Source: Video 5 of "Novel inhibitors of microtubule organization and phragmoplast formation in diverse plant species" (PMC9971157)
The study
The authors screen kinase-inhibitor and drug libraries for compounds that affect plant cell division, using Arabidopsis zygotes, then examine the selected compounds in tobacco BY-2 cultured cells and other plants.

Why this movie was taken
To follow PAKRP1L, an Arabidopsis class II Kinesin-12 known to associate with the phragmoplast (the plant cytokinetic microtubule array), in dividing BY-2 cells with no compound or with PP2, a kinase inhibitor (10 µM is the usual dose). Cells express Clover-PAKRP1L (green fluorescent protein) and mScarlet-i-tubulin (red fluorescent protein, microtubules). Display colours are not stated; green for PAKRP1L and magenta for microtubules is likely. Spinning-disk confocal, 60x lens, one image every 30 s. The file opens with the title card "Control cell (no compound)"; a PP2 clip presumably follows it, so the clock may restart. Time is from anaphase onset; the caption says h:min, but the 30 s interval suggests min:s. Scale bar 10 µm, if shown.

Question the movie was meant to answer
Where is PAKRP1L relative to the microtubules over time after anaphase onset, and does this, or the microtubule arrangement, differ with PP2?

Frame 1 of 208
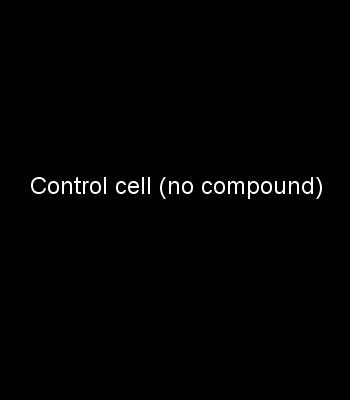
A tobacco BY-2 cell divides by building a new wall from the inside out. After the anaphase spindle separates the chromosomes, microtubules between the daughter nuclei reorganise into the phragmoplast, two opposed arrays whose plus ends face the division plane. Vesicles travel along these microtubules and fuse at the midzone into the cell plate. From other work, the phragmoplast then expands toward the cortex as microtubules are added at its rim and lost from its older centre, until the plate meets the parental wall.

Class II Kinesin-12 motors such as PAKRP1L are known to concentrate near the plus ends at the midzone, where Arabidopsis mutant and localisation studies suggest they help keep the two halves as organised, opposed arrays. Here Clover-PAKRP1L reports where the motor sits, and mScarlet-i-tubulin reports the microtubules it works on. The experiment asks when PAKRP1L gathers at the midzone after anaphase onset, and whether the kinase inhibitor PP2 alters that recruitment or the array itself, which would suggest that phosphorylation matters here.

No cell is visible yet: the card only identifies the coming cell as the untreated control, so its mitotic stage and the motor's starting position remain unknown.

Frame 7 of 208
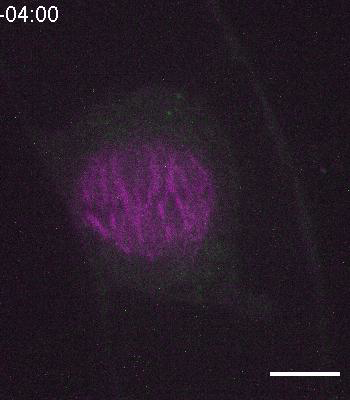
The control cell is still holding its chromosomes in a mitotic spindle, four minutes before anaphase onset if the clock reads min:s. mScarlet-i-tubulin shows thick bundles running roughly pole to pole through a broad array about 19 µm wide and 16 µm long. Plant cells lack centrosomes, which fits these blunt, wide poles. The thickest bundles are probably kinetochore fibres, holding unlabelled chromosomes under tension until the spindle checkpoint is satisfied.

Clover-PAKRP1L has not gathered on this array: a faint, even haze fills both the cytoplasm and the spindle region, with no bright line at the spindle's middle. Instead the haze is about a tenth dimmer in a band across the equator, where tubulin shows no such dip. That is probably the aligned chromosome plate excluding soluble protein, which would mean the cell is already in metaphase. So abundant microtubules alone are not enough to concentrate the motor visibly. Mitotic kinase activity may keep it off until anaphase, as shown for some other midzone proteins, or it may need a microtubule arrangement that forms only later. The haze is weak enough that autofluorescence or tubulin spillover could contribute, and a small spindle-bound pool could be missed.

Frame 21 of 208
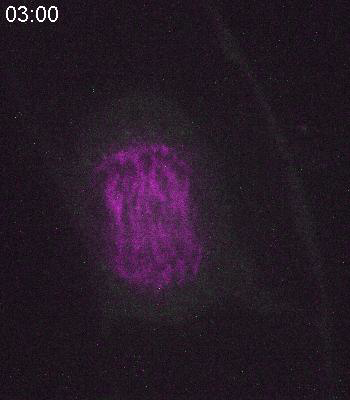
The control cell has separated its chromosomes and is turning its spindle into the microtubule scaffold for the phragmoplast. The array hardly changes until about 30 s before onset. It then lengthens from about 17 to 21 µm and narrows from about 19 to 13 µm within three minutes. The lengthening fits anaphase B, probably driven by antiparallel microtubules sliding apart, as plus-end-directed kinesin-5 does in other systems. The narrowing probably reflects kinetochore fibres shortening while interzone microtubules bundle together.

The faint Clover haze supports true segregation: the single dark band that crossed the equator before onset is replaced by two, roughly 10 µm apart by 1:30 and about 14 µm apart by 2:30. These are probably the sister chromosome sets, seen only because they exclude soluble protein.

Microtubules still run through the middle without a clear gap, so two distinct phragmoplast halves have not resolved. Clover-PAKRP1L still forms no visible midzone band, so anaphase onset does not immediately bring detectable accumulation. The motor may need further dephosphorylation or more ordered plus ends, though weak early binding could be hidden. The clock advances seven minutes over 14 frames, confirming min:s.

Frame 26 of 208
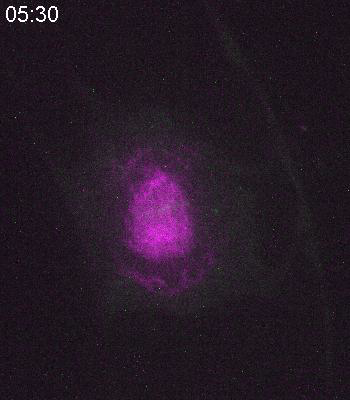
The control cell has condensed its interzone microtubules into an early phragmoplast, and PAKRP1L is already gathering in a line at its middle. Between 3:30 and 4:30 the continuous anaphase array splits into a central core about 13 µm long and 9 µm wide, with weaker remnants at the poles. The dark zones separating them, clearest on the lower side, probably hold the daughter chromosomes: the Clover haze is low there too.

The core then changes little in size, but its mScarlet-i-tubulin signal brightens. This fits new microtubules being nucleated and bundled between the daughter chromosome sets while polar microtubules depolymerise and free tubulin for reuse; movement into the focal plane could contribute.

Clover-PAKRP1L gives at most a hint across the core's middle at 4:30. By 5:00 it is a distinct, thin line about twice as strong as the random streaks seen before anaphase, and by 5:30 it is slightly stronger and tilted. The motor therefore arrives within about a minute of compaction, perhaps because plus ends are now concentrating there. Tubulin still crosses the midzone without a clear gap, so recruitment seems to precede full separation of the two halves. In Arabidopsis the crosslinker MAP65-3 reaches the anaphase overlap before PAKRP1 and PAKRP1L and is needed to retain PAKRP1 at the midzone [PMC6747500], so crosslinked overlaps may be what the motor recognises here.

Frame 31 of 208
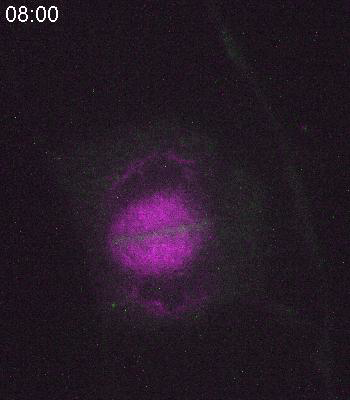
The control cell now has a two-sided phragmoplast that is starting to expand, with PAKRP1L firmly at its midzone. The Clover-PAKRP1L line already present at 5:30 strengthens by about a third by 6:30 and lengthens with the array. From 6:00 mScarlet-i-tubulin weakens along the same line, to about a fifth below its two flanks, so the halves resolve about a minute after the motor line appears. This fits PAKRP1L marking plus ends and perhaps limiting microtubule overlap, but the order alone cannot show that it causes the separation.

The array widens from about 9–10 to 12–14 µm by 8:00, roughly 0.5–0.8 µm/min at each edge, while shortening slightly along the division axis. New microtubules are probably nucleated and captured at the rim. PAKRP1L spans the whole width, suggesting that recruitment keeps pace with rim growth. Tubulin still fills the centre, so microtubule loss there has not visibly begun.

Clear zones now flank both halves, capped by thin polar microtubules that probably lie on the far sides of the re-forming, unlabelled daughter nuclei.

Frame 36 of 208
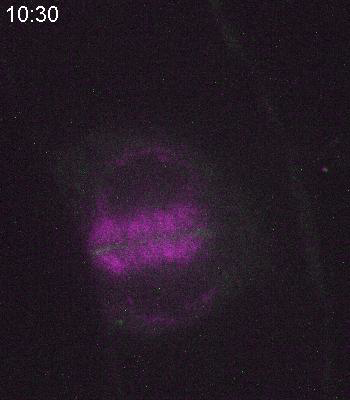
The control cell is rapidly converting its compact phragmoplast into a broader, shorter one, and PAKRP1L is leaving the centre. Between 8:00 and 10:30 the array widens from about 12 to 16–17 µm, faster than before, while its length along the division axis drops from about 11 to 8 µm. Because the midzone persists as the outer boundaries draw in, the microtubules probably shorten mainly from their nucleus-facing minus-end sides, or long ones are replaced by shorter ones. Expansion is now lopsided: one edge advances at about 1.4 µm/min, three times as fast as the other.

Central mScarlet-i-tubulin falls by about a quarter while it rises at the advancing edge, leaving the array nearly uniform rather than hollow. Clover-PAKRP1L changes more: its central signal drops to less than half by 10:30 and is clearest near both ends, especially the advancing one. The motor therefore thins out before central microtubule loss is obvious, perhaps because older plus ends or overlaps lose order before the microtubules disassemble.

The clear zones enlarge as the array shortens and the polar microtubules move outward and fade, consistent with growing daughter nuclei, which are unlabelled.

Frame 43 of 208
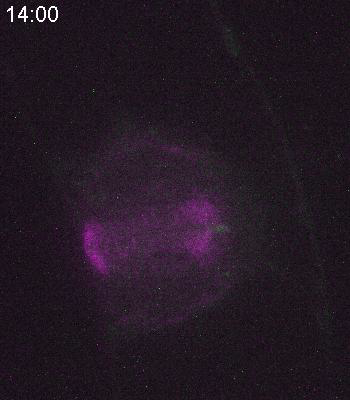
The control cell has opened its disc-shaped phragmoplast into what is probably a ring, seen in section as two edge clusters. Central mScarlet-i-tubulin first drops below the edges around 11:30–12:00, falls sharply by 13:00 and leaves only haze by 14:00. The older central microtubules have therefore largely disassembled, probably where the unlabelled cell plate no longer needs dense vesicle delivery, freeing tubulin for growth at the rim. The phragmoplast still widens, from about 15–17 to 20–21 µm, somewhat more slowly overall.

The two edges now swap roles. The one that led slows to a stop by about 13:30, becomes a thin crescent without a clear midzone gap, and loses its visible PAKRP1L after 11:30, while its tubulin stays bright; it has probably reached the parental cortex, although tilt out of focus could also hide the motor. The lagging one roughly doubles its speed, to about 0.9 µm/min. It keeps two lobes, with Clover-PAKRP1L concentrated between them and slightly beyond the brightest tubulin. PAKRP1L thus leaves the dismantled centre and persists at the growing rim, perhaps on sparse new plus ends too dim to see.

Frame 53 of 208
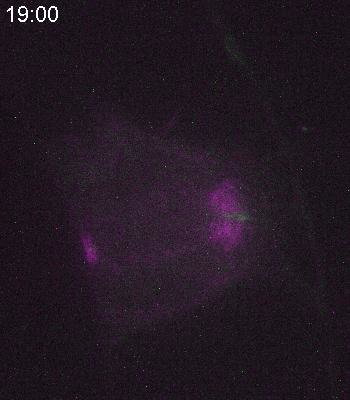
The control cell is finishing its plate on one side while building steadily toward the other, a polarised pattern known from other vacuolated plant cells. The stationary cluster shrinks along the division axis from about 7–8 to 4 µm, with no visible PAKRP1L. That supports the earlier reading that it has met the parental cortex, where its microtubules are now being dismantled.

The opposite edge advances about 3 µm in five minutes, easing to roughly 0.6 µm/min, and widens the phragmoplast to about 23 µm. Its two lobes keep much the same size as they move, so they probably turn over, growing at the leading side and depolymerising behind, rather than simply elongating. The interior stays free of dense microtubules.

Clover-PAKRP1L travels with this edge as a line, running between the lobes and slightly ahead of the bright tubulin throughout. The motor therefore tracks the active rim, perhaps binding sparse new plus ends there. The faint line beyond is probably the far wall, still several micrometres away.

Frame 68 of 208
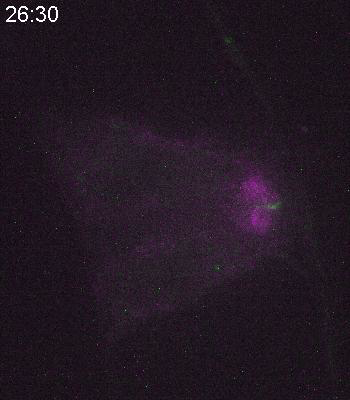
The control cell has finished dismantling the phragmoplast on the side that probably reached the cortex first, while the opposite edge keeps building. The stationary tubulin cluster fades steadily and is indistinguishable from background by 24:00, without PAKRP1L reappearing. This strengthens the reading that its microtubules depolymerise once the plate attaches there, although the unlabelled plate cannot confirm fusion.

The active edge advances another 4.5 µm or so in 7.5 minutes, unchanged at about 0.6 µm/min, leaving roughly 4 µm to the probable far wall. Its lobes shorten modestly along the division axis, from about 9 to 8 µm, yet remain paired, as expected if assembly ahead still nearly balances loss behind.

Clover-PAKRP1L stays as a short line between the lobes, projecting past the bright tubulin, and is clearest around 22:00–24:00. Its tilt varies as the edge advances, perhaps reflecting steering toward the cortical division site. The motor therefore remains with the working edge, not the finished plate.

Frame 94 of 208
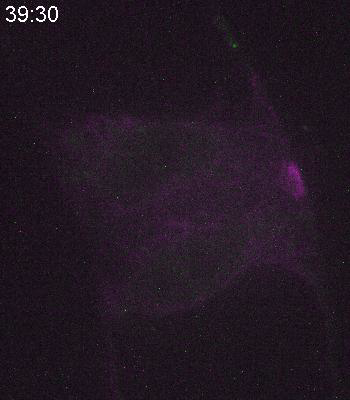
The control cell's remaining phragmoplast edge has reached the far wall and is now being dismantled, so the plate has probably spanned the cell about 33–35 minutes after anaphase onset. The edge covers the last 4 µm or so at nearly the same 0.6 µm/min, then stops. Its inner side keeps drawing toward the wall, flattening the two lobes into a thin crescent about 5 µm long by 37:30, which is dimmer by 39:30. Microtubule loss behind evidently continues after the wall leaves no room for growth ahead.

Clover-PAKRP1L leads the edge to the wall, bright at 31:00–32:00 and still a line at 33:00. By 35:00 it has shrunk to a dot against the wall, which lingers until about 37:00 and cannot be told from tubulin spillover by 38:30. Most of the crescent's tubulin is still there at that point. The motor thus leaves before most microtubules do, perhaps as ordered plus ends disappear. The first side showed the same sequence, supporting its interpretation as cortical arrival.

From about 34:00 tubulin also begins to gather between the two tubulin-poor ovals that are probably the daughter nuclei. From about 36:00–38:00 it extends along the side wall, probably as cytoplasm spreads there and cortical microtubules begin to return; individual filaments are not resolved.

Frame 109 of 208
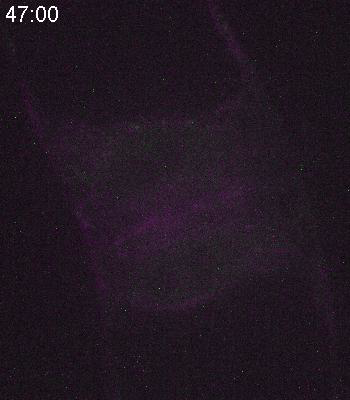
The control cell has dismantled the last of its phragmoplast and is rebuilding an interphase-like microtubule network. The crescent at the far wall thins and dims from 39:30 to 43:00, leaves only a trace at 44:30 and is gone by 46:00, roughly 12 minutes after that edge stopped. Clover-PAKRP1L does not return there, so the last microtubules disassemble without visible motor.

As the crescent fades, mScarlet-i-tubulin keeps gathering between the probable daughter nuclei. By 44:30–47:00 it forms streaks roughly parallel to the division plane, unlike phragmoplast microtubules, which cross it. Tubulin also stays clear along the side walls, supporting the earlier suggestion of cortical return. In other BY-2 studies, new microtubules arise from nuclear surfaces and then populate the cortex; freed tubulin probably feeds similar growth here, though focal drift could contribute.

PAKRP1L marks none of these new arrays, so it appears selective for the phragmoplast midzone rather than for microtubules in general.

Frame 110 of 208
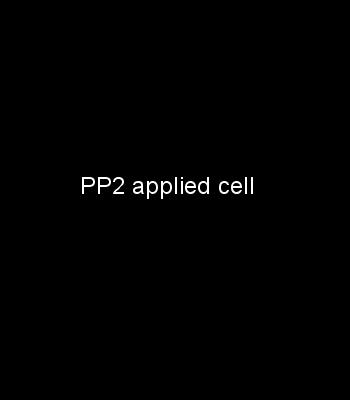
The movie now turns from the untreated cell to one given PP2, but no cell is visible yet, so its stage and response are unknown. The control supplies the benchmarks: PAKRP1L gathers at the midzone about 5:00–6:30 after anaphase onset as the two halves resolve, the centre clears by about 14:00, and the last edge reaches the far wall near 33–35 minutes, losing its motor before its microtubules.

PP2 was developed against animal Src-family tyrosine kinases, which plants lack as clear counterparts, so its target here is probably another kinase. In tobacco, a MAP kinase cascade is known to phosphorylate the microtubule bundler MAP65 and promote phragmoplast expansion. Blocking a step like that might slow expansion or central clearing while leaving PAKRP1L in place. A fault in motor recruitment or plus-end organisation should instead give a missing, broad or misplaced midzone line. With one cell per condition, small timing differences could be ordinary variation.

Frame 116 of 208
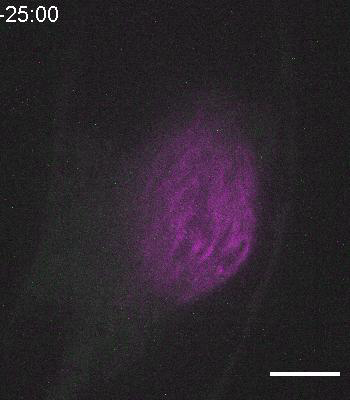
The PP2-treated cell is already in early mitosis, probably organising its spindle after nuclear envelope breakdown, 25 minutes before anaphase onset. mScarlet-i-tubulin fills an irregular, elongated array about 28 µm long and 17 µm wide, with wavy bundles that run mostly lengthwise but lack clear, focused poles. Dark gaps between bundles probably hold the unlabelled chromosomes, which microtubules may still be capturing and aligning. A late-prophase nucleus seen close to its microtubule-covered surface could look similar, since no envelope marker is present.

Clover-PAKRP1L shows no line or cluster on the array, only faint background around it. That matches the control before anaphase, so PP2 has not caused visible premature recruitment at this point.

The disorder cannot yet be blamed on PP2. The control was first described only four minutes before anaphase, with a mature spindle, so the two stages do not match; whether this array becomes a compact bipolar spindle will be more informative.

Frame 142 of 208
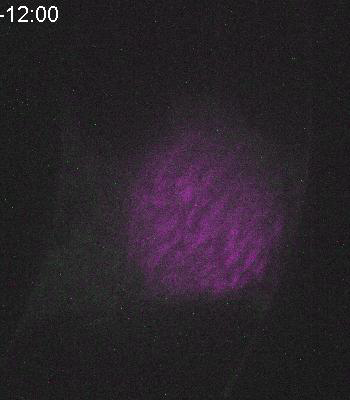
The PP2-treated cell is gathering its disordered mitotic array into a broad, more ordered spindle, so microtubules can still be aligned in the drug. mScarlet-i-tubulin rounds up mostly before 20:30 before anaphase, from about 28 × 17 to 25 × 20 µm, then changes little in size. Over the following minutes the wavy bundles, including looped ones at one margin, give way to shorter, roughly parallel streaks tilted along a common oblique direction. These are probably kinetochore fibres and bridging bundles being aligned by motors and crosslinkers as chromosomes congress, with the dark gaps between them probably holding unlabelled chromosomes. This favours prometaphase over late prophase.

The poles remain unfocused and the array is larger than the control's spindle, but this is still 12 minutes before anaphase, so neither can be assigned to PP2. Tubulin also looks dimmer, which bleaching or focus could explain. Clover-PAKRP1L still does not mark the array, so better-aligned spindle bundles do not visibly recruit it either.

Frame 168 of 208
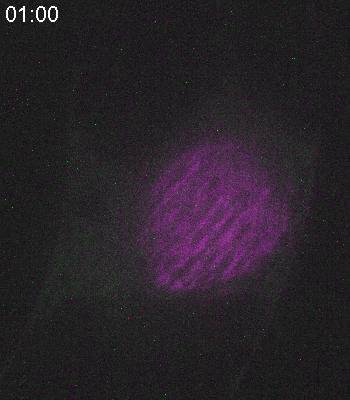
The PP2-treated cell has completed its spindle and entered anaphase by the movie's clock, so the drug has not prevented bipolar alignment or anaphase entry. From 12:00 to about 3:30 before onset, the array contracts by roughly a tenth, while short mScarlet-i-tubulin streaks keep changing within it. This fits continuing turnover and bundling as the last kinetochores probably attach. Between 1:00 before and 1:00 after onset, the bundles become longer, straighter and more continuous, and the array lengthens along its oblique axis from about 18 to 21 µm, comparable to the control's elongation. Sliding of interzone microtubules could explain this, although rotation into the focal plane might also do so.

The poles remain broad, as in the control, making the earlier lack of focus unlikely to be a PP2 defect. Tubulin still crosses the whole middle, and chromosome separation cannot be confirmed without a DNA marker. Clover-PAKRP1L remains unrecruited, which is expected because the control motor appeared only about 5:00 after onset. The coming minutes are therefore the real test of PP2.

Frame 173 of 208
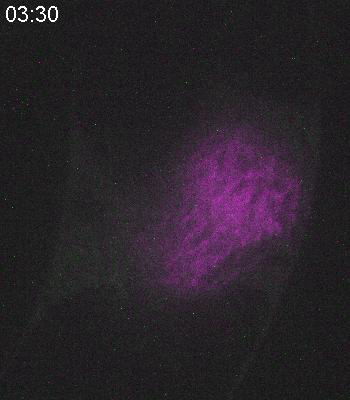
The PP2-treated cell is remodelling its anaphase spindle toward a phragmoplast scaffold, much as the control did at this stage. From 1:00 to 3:30 the array narrows by roughly a quarter across its oblique axis, its flanks drawing in while its length changes less. The long parallel bundles shorten and blur from about 2:00, and mScarlet-i-tubulin brightens in the middle from 2:30 as the ends fade. Kinetochore fibres are probably depolymerising while interzone microtubules are bundled or newly nucleated, although movement into focus could contribute. Together, the narrowing and central brightening support the earlier reading of true anaphase rather than rotation alone.

The central mass is broad and lopsided, without the clear dark zones that began isolating the control's core between 3:30 and 4:30. That may mean slightly slower compaction, or just an oblique view of a larger spindle. Clover-PAKRP1L still forms no midzone line, as expected before about 5:00, so PP2's effect on recruitment remains untested.

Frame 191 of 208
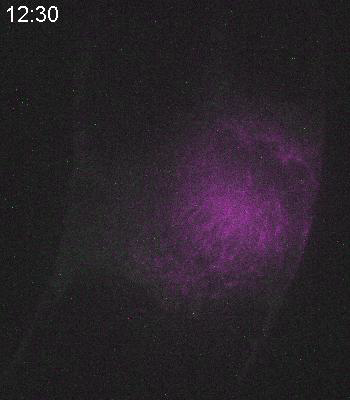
The PP2-treated cell gathers microtubules between its separating chromosomes but does not organise them into a recognisable two-sided phragmoplast. By 6:00–7:00 mScarlet-i-tubulin condenses into a bright, lopsided core about 9 µm wide and 13 µm long, nearly the control core's size though about two minutes later, so compaction itself works. Dark spaces, probably one unlabelled chromosome set, separate it from a polar cap near the side wall. From about 8:00 the core spreads, and from 9:00 it dims, into a rounded mass of short, hazy streaks with no midzone gap or paired edges. The control was already clearing its centre by 12:30.

Clover-PAKRP1L never forms the midzone line the control had by 5:00: no streak exceeds the level seen before anaphase, whereas the control's line rose to about three times that. A faint haze over the core follows tubulin closely up to about 9:00 and is only slightly stronger afterwards, so spillover or unbound protein can explain most of it. An oblique view could still spread out a real line, and weak expression could hide some motor. This points away from simply slowed expansion with normal recruitment. PP2 may block motor loading, leaving the halves unseparated, or disrupt the overlaps the motor needs: in Arabidopsis, PAKRP1 is lost from the midzone without the crosslinker MAP65-3 [PMC6747500]. The near-simultaneous defects cannot show which comes first.

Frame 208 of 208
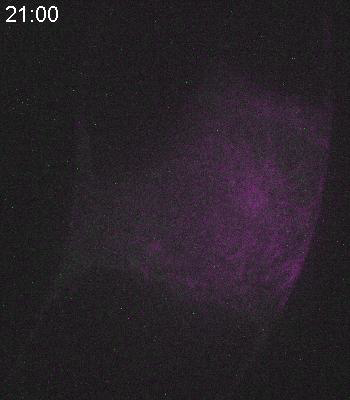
The PP2-treated cell loses its central microtubule mass without ever opening it into an expanding ring, so its phragmoplast appears to have failed rather than been delayed. The mScarlet-i-tubulin core fades and disperses mainly between 12:30 and 16:30, leaving by 18:00 a small focus that persists, weakly, to 21:00. No paired, advancing edges replace it, whereas the control still had a growing, PAKRP1L-lined edge at 21:00.

Clover-PAKRP1L still forms no midzone line. In Arabidopsis, microspores lacking both PAKRP1 and PAKRP1L also fail to arrange bipolar phragmoplast microtubules, but somatic cells of the same mutant divide normally, probably because other motors compensate [PMC6747500]. Absence of this one motor is therefore unlikely to explain the collapse in a tobacco somatic cell by itself. PP2 probably hits related motors too, or damages the array first.

Tubulin meanwhile strengthens along the nearby side wall, about doubling in its lower part, so bleaching alone cannot explain the central loss, though focal drift may contribute. This may be early cortical microtubule return, suggesting that mitotic exit continues without a working phragmoplast. Plate failure and a binucleate cell are likely, but neither membrane nor DNA is labelled, and the movie ends here.

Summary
The tobacco cell builds its new wall with a phragmoplast, two opposed microtubule arrays meeting at the division plane. In the control, the spindle elongated and narrowed after anaphase onset, the probable chromosome sets moved about 14 µm apart, and interzone microtubules condensed into a central core by 4:30. PAKRP1L formed a line at its middle by 5:00, about a minute before the two halves resolved. The array widened, PAKRP1L thinned from the centre from about 10:00, and central microtubules were lost by about 14:00, probably leaving a ring. One edge advanced at up to 1.4 µm/min and probably reached the cortex by 13:30; the other, still lined by PAKRP1L, continued at 0.6–0.9 µm/min and stopped at the far wall around 33–35 minutes. There the motor shrank to a dot and was gone by about 38:30, the last phragmoplast microtubules by 46:00, and interphase-like microtubules were returning.

With PP2, the cell formed a bipolar spindle, elongated it much as the control did and apparently entered anaphase. Its interzone microtubules condensed to a control-sized core by 6:00–7:00, about two minutes late, but spread from about 8:00 into a disordered mass and largely dispersed between 12:30 and 16:30. No PAKRP1L line or expanding edge was seen by 21:00.

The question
The movie answers partly. In the control, PAKRP1L sits at the midzone between the two phragmoplast halves from 5:00 (frames 25–31), then follows the expanding edge until it reaches the wall (frames 43–89). With PP2, both features differ: no midzone PAKRP1L rises above the pre-anaphase noise and the microtubules never form paired, expanding halves (frames 179–208). The study's companion movies of the sister motor PAKRP1 show the same contrast in other cells, including one followed with labelled chromosomes that did separate in PP2, so it is unlikely to be only an oblique view here. It does not show whether lost motor recruitment causes the disorder or results from it, nor which kinase is involved. Arabidopsis somatic cells divide without PAKRP1 and PAKRP1L [PMC6747500], so losing this motor alone is a doubtful cause. One candidate kinase is TIO, which binds both motors and is needed for phragmoplast function in Arabidopsis [PMC13323771]; nothing here tests it. One cell per condition, weak motor signal and no DNA or plate marker also limit the conclusion.

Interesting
1. PAKRP1L extends slightly beyond the bright tubulin at the advancing edge (12:00–33:00). It may bind sparse new plus ends, or plate or cortical components. I am moderately sure of the offset, unsure of the cause. Imaging it with EB1 and a membrane dye, then briefly depolymerising microtubules, would separate these.

2. PAKRP1L leaves before most microtubules do at three places: the centre (10:00–10:30), the first edge (after 11:30) and the far wall (35:00–38:30). Ageing or plate attachment may remove the ordered plus ends it needs, or trigger its release. I am fairly confident of the order in this cell, less so of the trigger. Photobleaching PAKRP1L while tracking EB1 and plate attachment in many cells would test it.

3. Tubulin strengthens along the PP2 cell's side wall from about 12:00 to 21:00, though no working phragmoplast formed; the control showed this only from about 36:00–38:00. Cortical microtubules may return without cytokinesis finishing, perhaps using freed tubulin. Confidence is low, because focus and cell position differ. Cortical-plane imaging with DNA and cyclin B markers, followed for hours, would test it.

